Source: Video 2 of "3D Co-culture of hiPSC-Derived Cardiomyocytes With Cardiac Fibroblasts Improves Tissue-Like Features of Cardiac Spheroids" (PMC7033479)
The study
The authors make scaffold-free spheroids from human iPSC-derived cardiomyocytes, alone or mixed 4:1 with primary human cardiac fibroblasts (CF), and compare their structure, gene expression, electrical activity and contraction with those of 2D cultures.

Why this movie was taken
It belongs to the video analysis of contractile motion, with and without field pacing. It is phase-contrast light microscopy (10x lens) with no fluorescent marker. Ten panels: top row, cardiomyocytes only; bottom row, cardiomyocytes and CF. Columns from left: unpaced (endogenous rhythm), then 2, 3, 4 and 5 Hz. Only part of each spheroid is in view. The methods give recording at 240 frames per second, 37°C, and pacing with 10 V bipolar pulses of 4 ms. Playback speed, spheroid age and scale are not given for this movie, and no clock is printed. Each row appears to show one spheroid repeated, but this is not stated.

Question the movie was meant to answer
How do spheroids of each composition look and move, unpaced and at each pacing frequency?

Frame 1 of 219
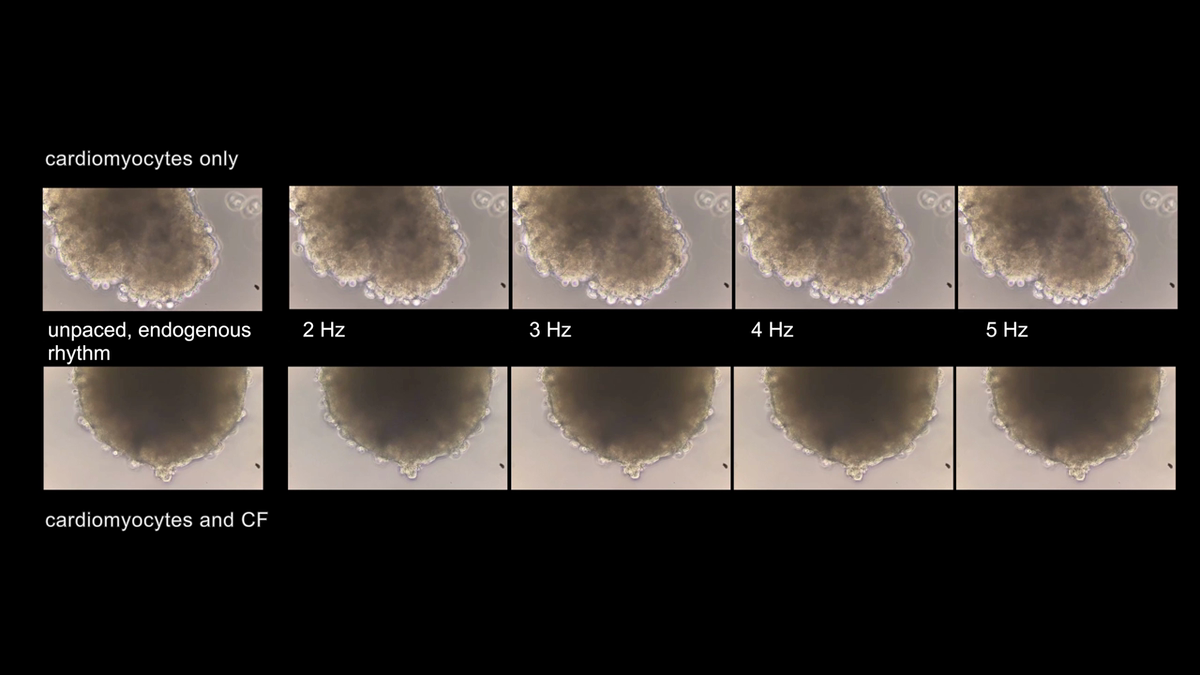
Cardiomyocytes derived from human iPSCs have aggregated here into scaffold-free microtissues, alone or with one cardiac fibroblast for every four cardiomyocytes. Such cardiomyocytes typically fire on their own; each action potential admits calcium, triggers release from the sarcoplasmic reticulum and drives actomyosin shortening, while gap junctions spread excitation so the aggregate beats as one. Fibroblasts do not contract rhythmically, but in other cardiac tissues they deposit matrix, pull cells together and can couple electrically to myocytes. Field pulses at 2 to 5 Hz test whether the tissue can recover excitability and relax fast enough to answer every stimulus, against its own unpaced rhythm.

The two compositions already differ in build. The cardiomyocyte-only spheroid is lobed, with a cleft between lobes, a granular, partly translucent interior and many rounded, phase-bright cells loosely attached at its edge. The mixed spheroid has a smooth, rounded contour and a far more opaque body, with fewer loose cells and one small cluster protruding from its rim. Fibroblast-driven compaction probably explains this, although greater thickness would also block light, and one spheroid of each kind proves little. A single frame cannot show contraction, so whether either tissue is resting or shortened remains open; outlines nearly match across each row.

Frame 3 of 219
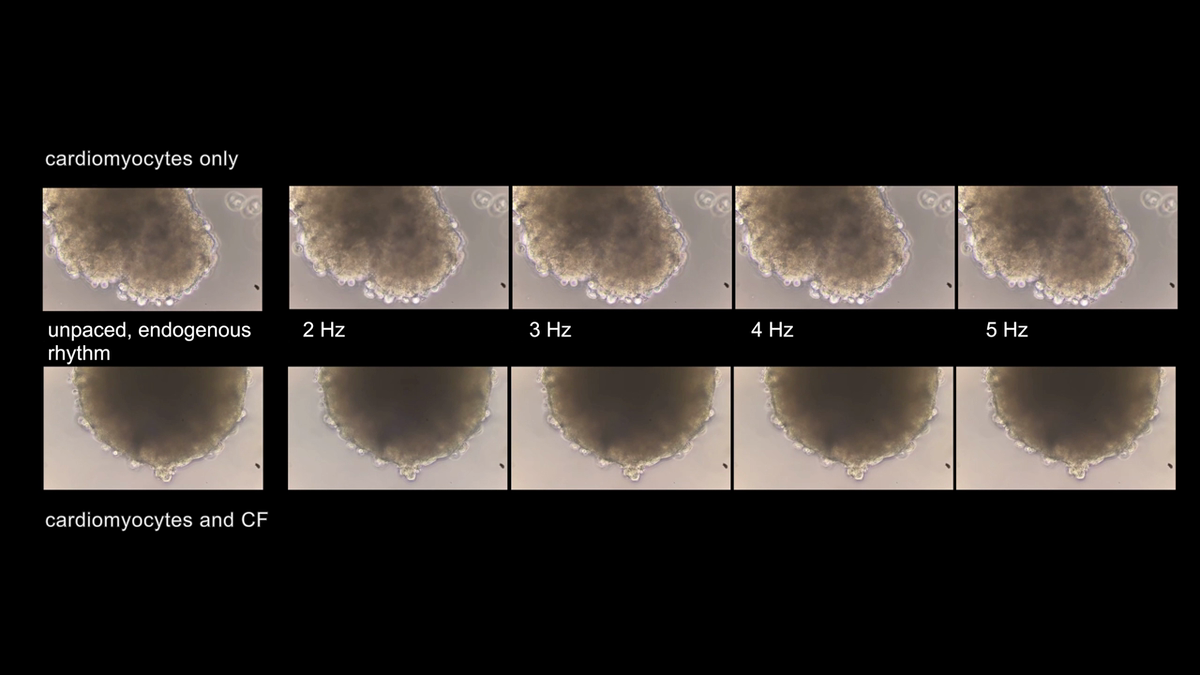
The cardiomyocyte-only spheroid is probably relaxing from a spontaneous beat already under way at the start. In the unpaced panel its free lobe draws inward, covering most of the distance in the first frame step and then slowing, as tissue does when it settles toward rest as calcium is cleared, rather than when it is abruptly activated. The rounded cells on the tip and flank ride along, while the debris nearby stays put, so the tissue is moving rather than the whole view. The far side shifts less, perhaps because it is held. Cell migration would be far too slow at any likely playback speed. The 2 and 3 Hz panels of this spheroid show a similar but smaller inward shift.

The mixed spheroid is moving too. At 2 Hz its pole starts drawn in and steps outward by frame 3, and at 3 Hz it also moves outward, probably recoiling after contraction. At 5 Hz it moves inward, while the unpaced pole stays still. The panels are therefore at different points of their beats, which is too little to judge whether each pulse is captured.

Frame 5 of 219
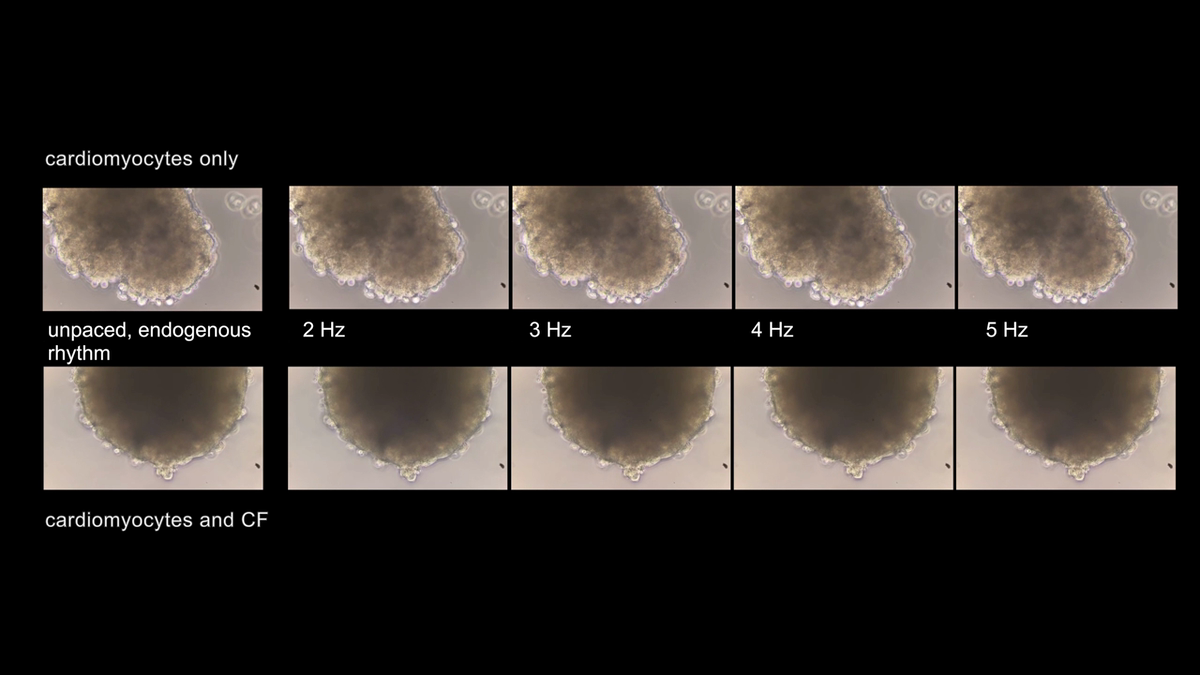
The unpaced mixed spheroid now contracts, so tissue containing fibroblasts also generates its own beat. Its pole is still until frame 4 and then snaps inward within one frame, as abrupt calcium release and sarcomere shortening would produce in a round body pulling toward its centre. The same pole also moves inward at 4 Hz, while at 5 Hz it moves outward and at 2 Hz it finishes its outward recoil.

At 4 Hz the cardiomyocyte-only lobe jumps outward, away from the body, carrying its rounded cells, with most of the travel in the last frame. The detached debris stays still. This abruptness suits activation better than relaxation, so shortening tissue outside the view is probably pushing or tilting the visible lobe. At 5 Hz the lobe moves back toward the body, which would then be relaxation. The unpaced lobe hardly moves further and is probably near rest. The panels are at different points in their beat cycles, but this interval is too short to show whether each pulse is captured.

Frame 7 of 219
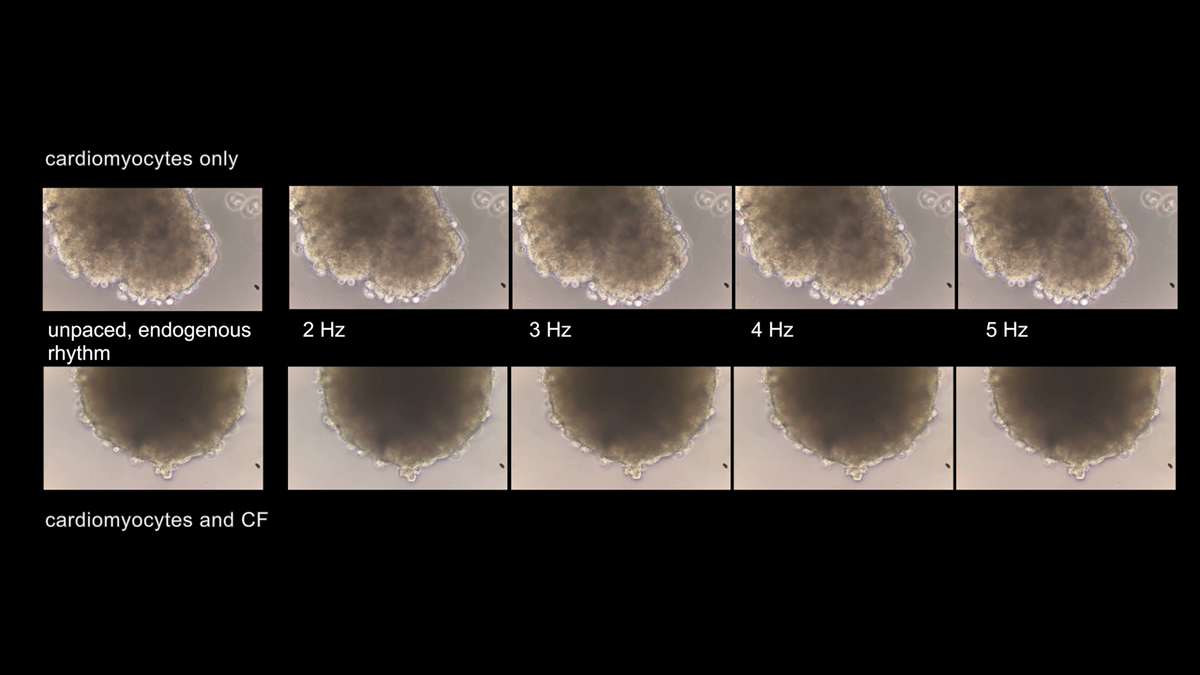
At 3 Hz the cardiomyocyte-only spheroid now makes the same kind of outward stroke just seen at 4 Hz. Its lobe leaves rest and accelerates outward across two frames, and the rounded cells at the tip travel further than those beside the cleft, as expected if displacement adds up toward the unrestrained end. The debris stays fixed. The abrupt start again fits activation, with hidden shortening tissue displacing the visible lobe. At 4 Hz the lobe holds its outward position for one frame and by frame 7 has already slid more than halfway back, probably relaxing.

The unpaced mixed spheroid completes its contraction, its pole drawn in furthest at frame 7. At 3 Hz the mixed pole starts inward at about the time that the other tissue's lobe goes outward, so the two builds appear to deform in opposite directions when they contract. The mixed pole at 4 Hz meanwhile recoils outward. The unpaced cardiomyocyte-only lobe and the mixed spheroid at 2 Hz are at rest. One partial stroke cannot establish capture.

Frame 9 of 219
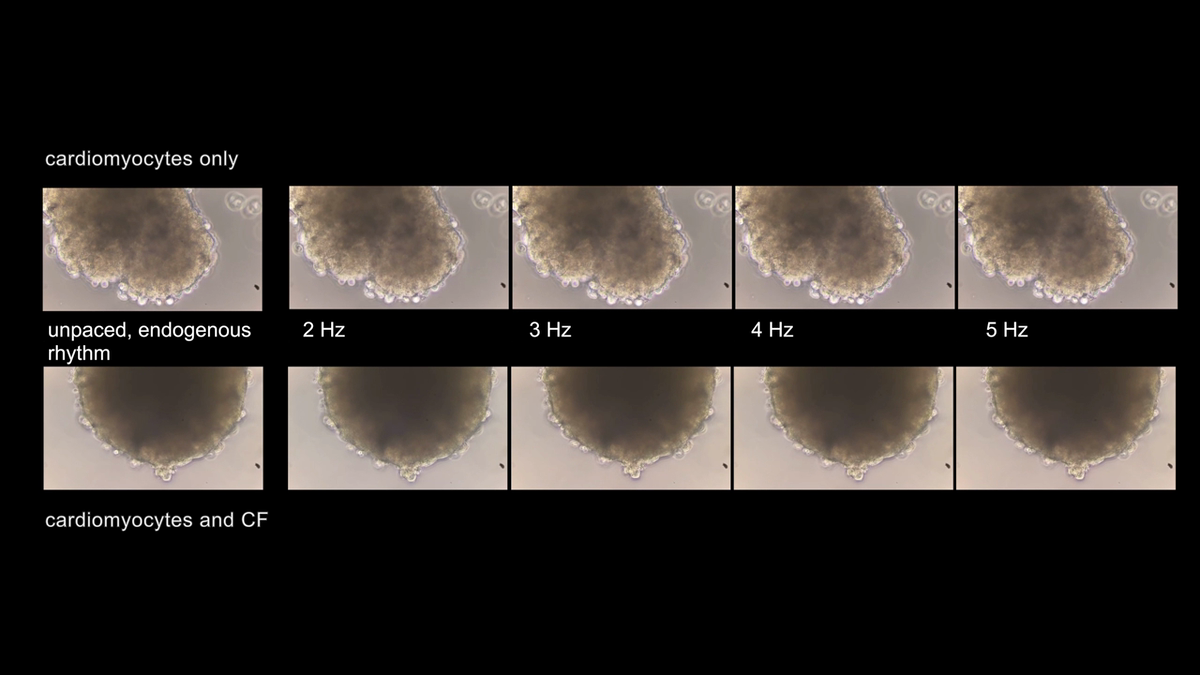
The unpaced mixed spheroid is relaxing. Its rim cells and protruding cluster travel outward, back toward the position held before the inward snap, and most of the return comes in the last step. As calcium is pumped away and cross-bridges release, elastic recoil would restore the contour. Because the pole left rest inward and now regains it, inward motion is the contraction in this tissue. Nothing visible stimulates it, so spontaneously firing myocytes are the likely source.

Both flanks shift with the pole and the smooth contour is kept, so this part moves more like a single body than the cardiomyocyte-only spheroid, whose far side travels less than half as far as its free tip. Fibroblast-laid matrix may be binding the cells into a stiffer mass, though compact shape alone could do the same.

Paced tissue is moving as well. At 3 Hz the mixed pole stays drawn in while the cardiomyocyte-only lobe begins to slide back, and at 4 and 5 Hz that lobe also retreats. The cardiomyocyte-only spheroid rests in the unpaced and 2 Hz panels.

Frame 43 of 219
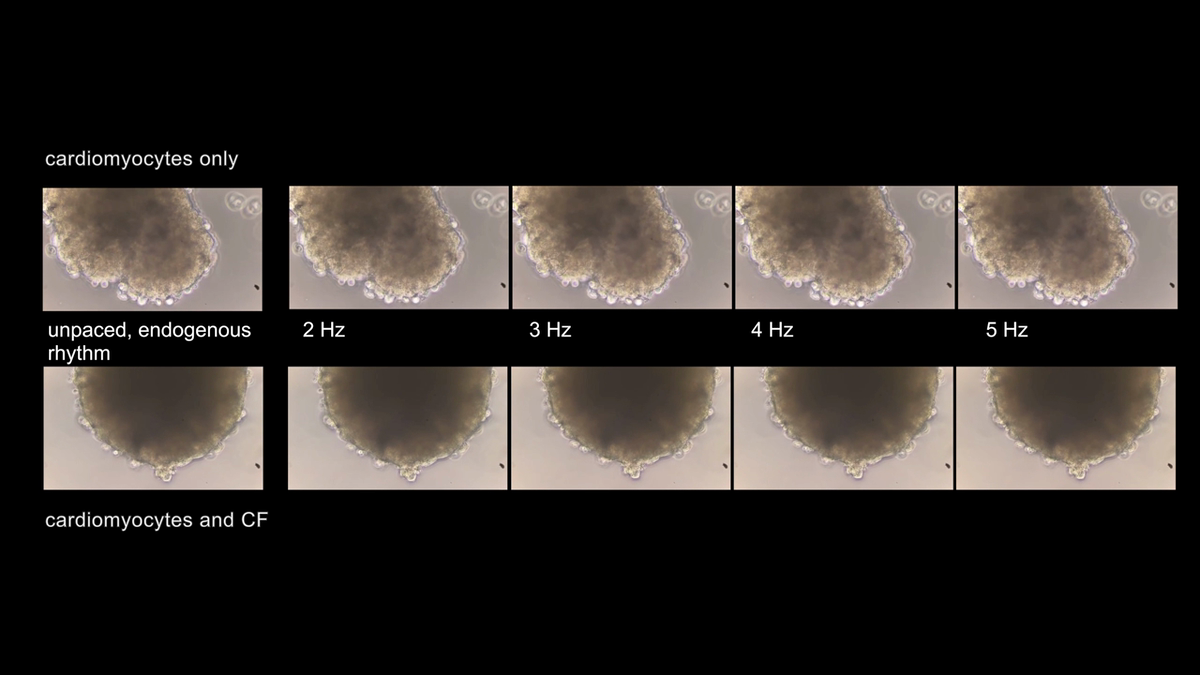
Both tissues now show sustained rhythms. The cardiomyocyte-only lobe at 2 Hz moves outward within about two frames, returns over roughly the next four and rests. Heart muscle usually shortens faster than it relaxes, because calcium release is abrupt while reuptake and cross-bridge detachment take longer, so outward is probably its contraction. The mixed spheroid at 2 Hz strokes inward just as clearly, near frames 14, 26 and 39, by almost 2% of its width. Unpaced, the cardiomyocyte-only tissue beats about every 11.5 frames and the mixed tissue about every 16, so the mixed one has the slower pacemaker.

At 3, 4 and 5 Hz both tissues beat every 8.4, 6.3 and 5.1 frames, shortening the cycle in the proportion that the labels demand. They therefore answer essentially every pulse. The cardiomyocyte-only lobe, however, alternates strong and weak strokes, the weak ones about two thirds of the strong at 4 Hz and less at 5 Hz. This is mechanical alternans, elsewhere attributed to calcium release sites or action potentials that have not recovered before the next beat (PMC8539281). The mixed tissue stays nearly uniform. Both keep their contours and loose cells.

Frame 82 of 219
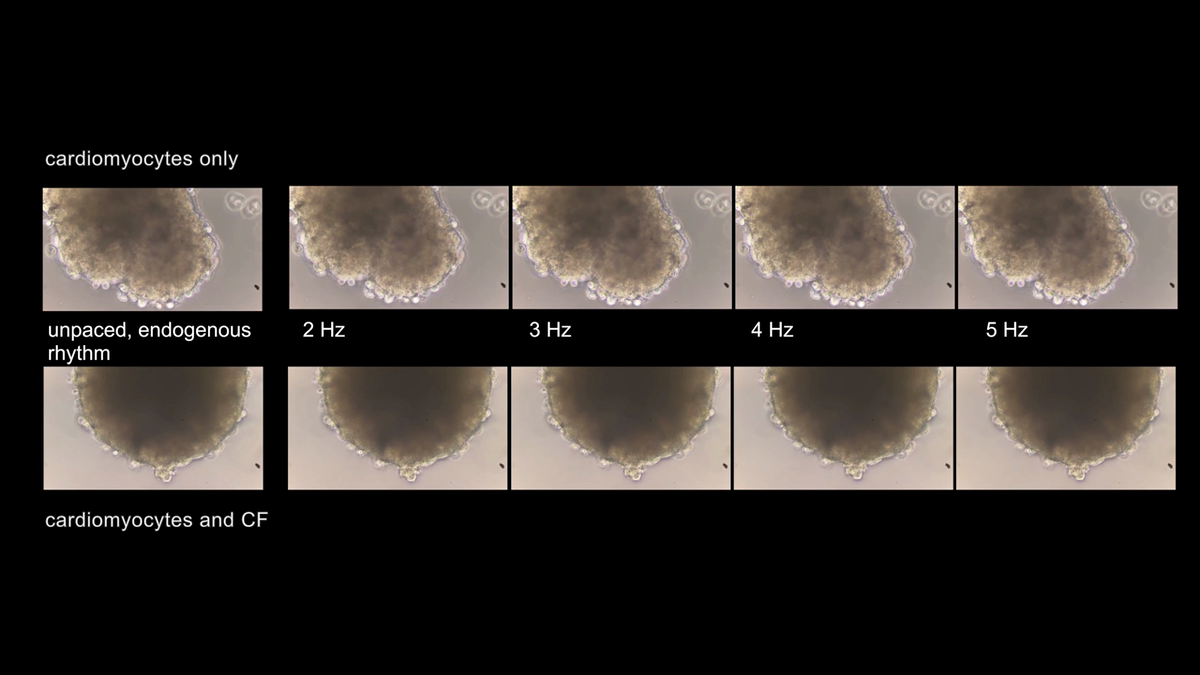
At 2 Hz, the mixed spheroid repeats a full beat. Its rim cells and protruding cluster draw inward at frame 75, stay in to about 78, then return outward mostly within one frame and hold. Flanks and cluster move together, supporting the single-body behaviour suggested earlier. The rim spends roughly two thirds of each cycle outward, barely drifting, and leaves that position abruptly, so outward is rest and the brief inward dwell is the contraction. Measured at half height, the dwell lasts about 3.8 frames, against 3.3 for the other tissue's stroke. Fibroblast-containing tissue may hold force slightly longer, but one spheroid of each kind and a different direction of motion leave that a guess.

The cardiomyocyte-only spheroid at 2 Hz repeats its known stroke: the free lobe moves outward at 73, peaks near 74, returns over about two frames, then rests. At 4 and 5 Hz it still alternates strong and weak beats, while the mixed tissue beats evenly, so the alternation persists rather than settling. Both tissues keep the same lobes, cleft, cluster and loose cells, so many beats have left no obvious lasting deformation or cell shedding.

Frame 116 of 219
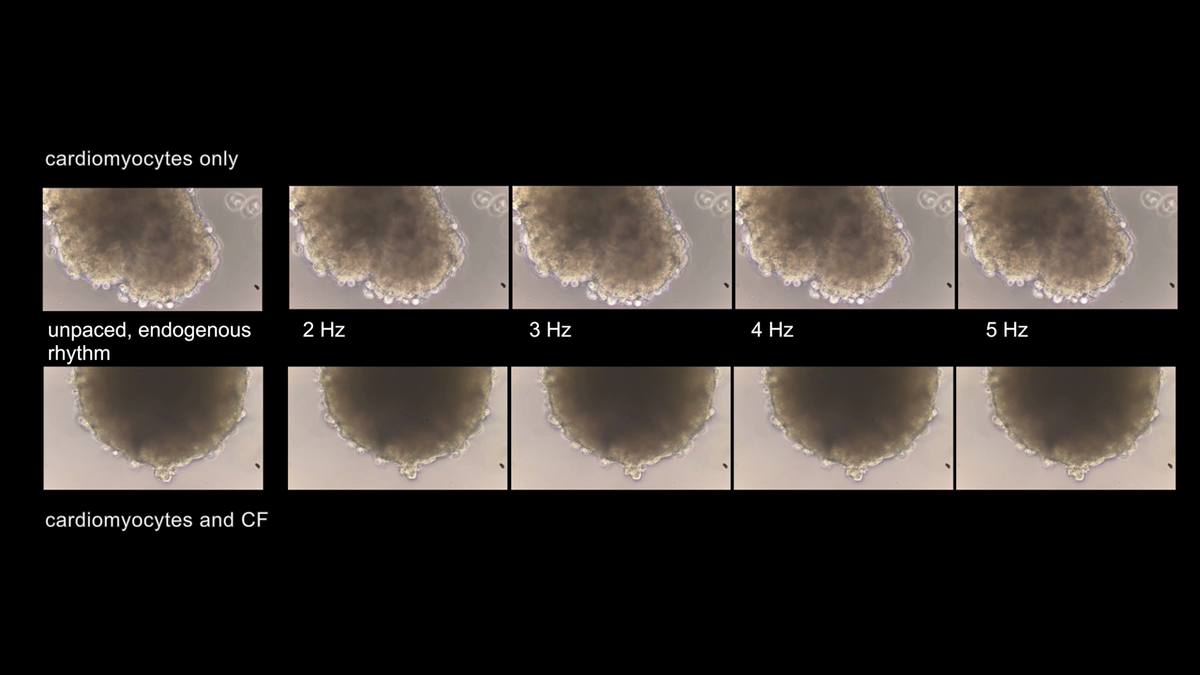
At 2 Hz both tissues rest and then begin a stroke at nearly the same moment, in opposite directions. The cardiomyocyte-only lobe holds for about five frames, jumps outward at 113, stays out for about two more and starts back. This abrupt departure again favours outward motion as the active phase, with shortening tissue outside the view displacing the lobe. The mixed rim starts inward within about a frame of it, by a slightly smaller amount, and is still drawn in at 116, as expected of its contraction.

The near-coincidence is not a fixed relation. The mixed rim beats every 12.6 frames, but the lobe's last two intervals are about 12 and nearly 15, and before this long pause it had been leading by two frames. Its relaxation then showed a small shoulder near 102 to 103. Since this tissue beats faster than 2 Hz on its own, it may be firing ahead of some pulses, with a reset afterward; no pulse is visible to confirm it.

Both tissues keep their architecture and resting positions. Capture at 3 to 5 Hz continues one to one, with alternating strength only in the cardiomyocyte-only tissue at 4 and 5 Hz and, weakly, at 3 Hz.

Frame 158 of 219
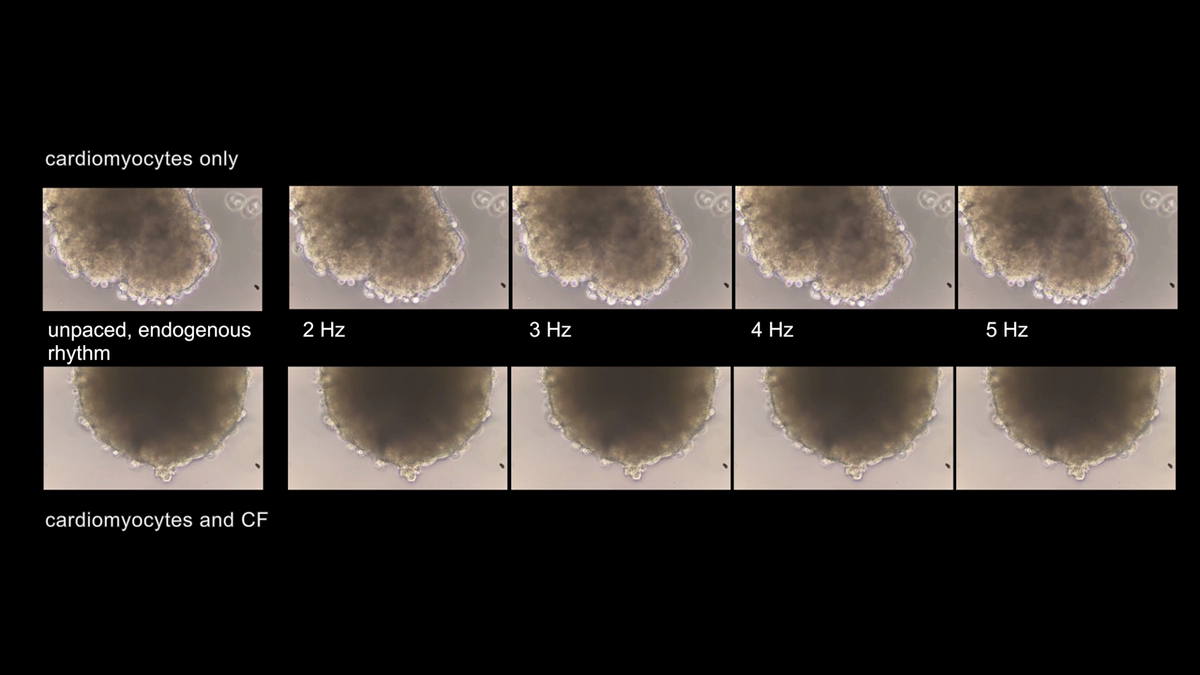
At 2 Hz the two tissues do not keep the phase relation seen around frame 116. The mixed rim moves inward at 151, stays in until about 154, then steps outward at 155 and holds, keeping its cycle of about 12.6 frames. The cardiomyocyte-only lobe starts outward already at 148 to 149, is fully out at 150 and is mostly back by 152. Its beats come about 12 frames apart, so its lead over the mixed rim grows from under one frame to almost three. This interval is close to its own unpaced cycle, which is shorter than the 2 Hz cycle. The lobe is therefore probably following its own pacemaker here rather than capturing each pulse, as pacing below the intrinsic rate would allow. A small shoulder at 152 to 153 interrupts its relaxation, perhaps a late pulse meeting partly refractory tissue, though that is a guess.

The mixed rim stays drawn in longer than the lobe stays out, as before. Its own rhythm is slower than 2 Hz, so its steady beat fits true capture.

Between beats, both tissues keep their contours, cleft, cluster and loose cells, so no remodelling or fatigue is evident.

